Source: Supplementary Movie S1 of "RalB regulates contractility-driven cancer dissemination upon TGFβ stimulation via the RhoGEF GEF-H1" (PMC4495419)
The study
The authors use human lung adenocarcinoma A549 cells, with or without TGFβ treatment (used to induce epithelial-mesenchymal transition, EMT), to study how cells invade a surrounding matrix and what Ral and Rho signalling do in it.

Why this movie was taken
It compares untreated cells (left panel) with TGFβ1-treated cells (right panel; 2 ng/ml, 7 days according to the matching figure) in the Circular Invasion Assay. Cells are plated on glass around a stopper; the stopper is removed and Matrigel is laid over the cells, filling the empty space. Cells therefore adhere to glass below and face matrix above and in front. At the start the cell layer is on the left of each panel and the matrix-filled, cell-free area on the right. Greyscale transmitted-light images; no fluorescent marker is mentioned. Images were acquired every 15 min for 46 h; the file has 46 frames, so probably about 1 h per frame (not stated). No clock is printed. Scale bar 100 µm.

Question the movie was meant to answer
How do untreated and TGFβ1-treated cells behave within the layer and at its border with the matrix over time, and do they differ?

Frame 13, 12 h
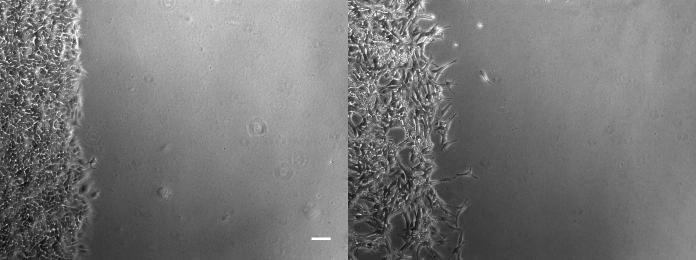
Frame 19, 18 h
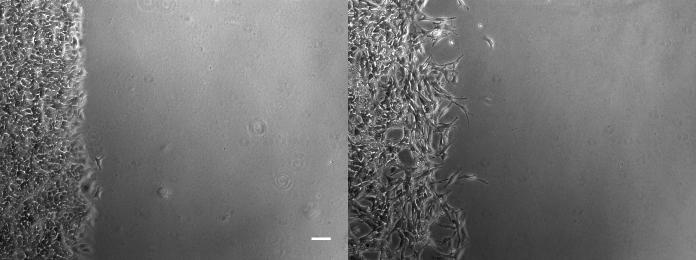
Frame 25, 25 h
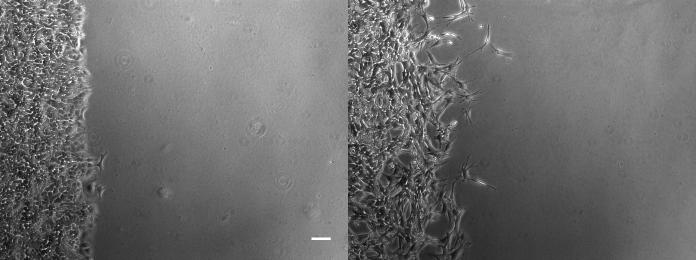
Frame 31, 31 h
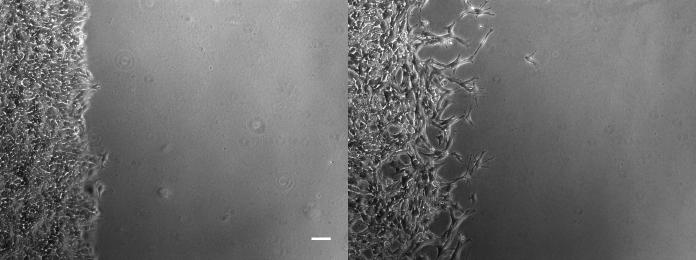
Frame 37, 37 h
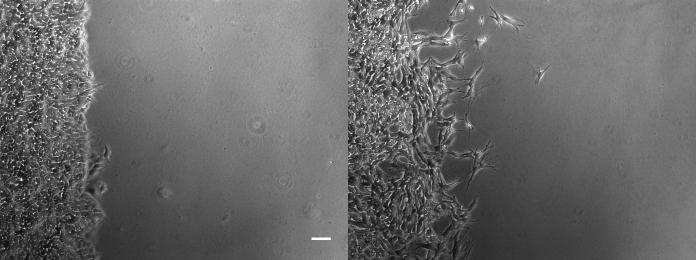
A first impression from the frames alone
A belt of spindles aligned along the border forms behind outward-pointing leaders. Seen: at 0 h the treated spindles point in many directions. From about 9-14 h, and clearly at 19-26 h, cells just behind the border lie mostly parallel to it as a band, while cells at the very edge point outward into the matrix. By 33-35 h part of the band has tilted obliquely toward anchored edge cells. The notes do not mention this ordering. Inference: the band could be a supracellular tension cable, nematic ordering of elongated cells at a boundary, or shear between a stalled edge and moving interior. Established: elongated cells in dense layers commonly show nematic order. If real, the band may hold most cells back, so that release occurs where it tilts or breaks.

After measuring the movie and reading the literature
Border-parallel belt of cells in one field
In the one field that could be measured, lung cancer cells made spindle-shaped by TGFβ lie parallel to the edge of their sheet in a belt roughly 100 µm wide, already partly present at the start, but two other fields of the same kind show no obvious belt, and the cause is untested.

The cause of this pattern cannot be tested here, and the one available check of generality went against it. Two other TGFβ control fields, printed in Fig 6A and Fig S4, show no obvious belt at 48 h by eye. The claim kept is therefore narrow: one field.

In that field, TGFβ-treated spindles lie parallel to the border in a strip 18-38 pixels (roughly 100-200 µm by the scale bar) behind the starting edge. All 8 blocks along the border are positive in all 7 time windows, with a score of 0.33 at frames 19-23. Interior strips average 0.05 and reach 0.18 at most, slightly overlapping the weakest band frames. The excess over the interior holds at three filter scales. At frames 19-23 the matched strip is positive in 4 of 8 untreated blocks and 2 of 8 under Y27632.

The first description needs correcting. The belt does not arise from disorder at 9-14 h: its score is 0.20 in the first frames, and the later gain reaches zero at two of three scales, so sharpening is not established. Untreated cells are not free of parallel texture either; at the coarse scale their strip scores 0.28 early, falling to 0.11. The belt spans most of the border with weak patches and stays put while the front moves on. Outward leaders exist only locally. The oblique turn at 33-35 h is at the top end, not in the upper-middle core.

The likeliest account is boundary ordering: elongated cells next to a straight stopper edge align with it and keep that order. Fibroblasts do so on patterned islands. This is inferred. A chance domain of aligned cells in one field remains a serious rival. A contractile cable rests on one Y27632 field that lacks the belt and moves outward at that depth; but that field differs from its first frames, so shape or spreading could explain the loss. Shear is disfavoured because mean motion along the border in the belt is about zero, by a coarse measure. Restraint of escape was not measured.

The untreated half of Movie S4 is the same field as this movie (r = 0.95, frame for frame), so it is no repeat; it also supports about one hour per frame.

In the passages and figures read, the paper reports no orientation; it calls the layer's dynamics chaotic. A related preprint finds radial, not parallel, order behind a TGFβ-treated front. What is left as new is only the setting. Orientation maps at time zero and later, across the authors' replicate fields, would decide whether the belt is general.

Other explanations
1. Chance: one local domain of aligned spindles in this field (about 25%). For: 0 of 2 independent control fields show it by eye; blocks and frames of one field are correlated. Against: 8 of 8 blocks along the border, far from interior strips of the same layer.

2. Contractile supracellular belt or cable (about 12%). For: no belt in the one Y27632 field (-0.10 versus +0.30); Y27632 lowers P-MLC2 (Fig 2E); displacement in the belt -0.11±0.02 px/frame at x = 58 versus +0.23±0.03 under Y27632. Against: no actin or myosin stain; belt patchy; the Y27632 field differs from its first frames (cells were pre-treated 2 h, Fig 6 legend) and spreads from 73 to 153 px, so loss of the belt may follow from spreading or cell shape. Its strip was fixed to the initial edge, though nearer the moving edge S was also negative (about -0.1 to -0.2). At scale 2.0 its band-interior difference is -0.04 [-0.12, 0.05], not distinct from zero.

3. Shear (about 4%). For: displacement rms along the border 0.57 versus 0.46 px across at x = 58. Against: mean along-border velocity 0.00±0.03 at x = 58. Displacements are locked to whole pixels, and the noise control was uninformative at 2 of 3 positions.

4. Edge halo or filter bias (about 4%). For: untreated strip at scale 2.0. Against: TGFβ strip is 18-38 px inside, and its excess holds at all 3 scales.

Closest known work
Nearest, opened: PMC8478414. 3T3 fibroblasts stay circumferential at pattern boundaries, REF 2c at 24 h too before turning radial; it states that all previous works showed circumferential alignment of non-epithelial cells on circular patterns. Same: elongated cells parallel to a boundary. Differs: fixed micropattern, no matrix; contractility is needed there for RADIAL order. Left as new: only the setting (TGFβ-treated A549 under Matrigel, belt behind the front), in one field.

Opened: PMC13404738 (preprint). TGFβ1-treated epicardial cells align RADIALLY in layers 3-6 behind a closing gap; Y27632 speeds closure. The opposite orientation, so TGFβ does not by itself predict a parallel belt.

Opened: PMC3275555. Same assay type, MDA-MB-231: elongated front cells and invasion chains; no parallel belt in the passages read.

Abstract only: PMC11459176, simulated nematic order from shear-aligning flows; PMC11234378, confinement aligns spindle-shaped fly cells.

From memory, untested: confined spindle-cell monolayers by Duclos and Silberzan, co-authors of this paper; not retrieved.

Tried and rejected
- S4 control as a replicate: it is the same field.
- Image correlation for flow: a known shift was recovered, but displacements are whole pixels, so slow untreated motion reads as zero; noise control uninformative at 2 of 3 positions. Weak evidence only.
- Automatic outline of the compact edge: it enclosed voids and fingers, so strips were fixed to the initial edge.
- Measuring printed figures: no image files found under /data; judged by eye.
- The claim that the belt sharpens over time: withdrawn as established (zero reached at 2 of 3 scales).
- Not run: cell segmentation, defect mapping, and comparison of escape sites with breaks in the belt. Cannot be run here: actin/myosin staining, laser cut.

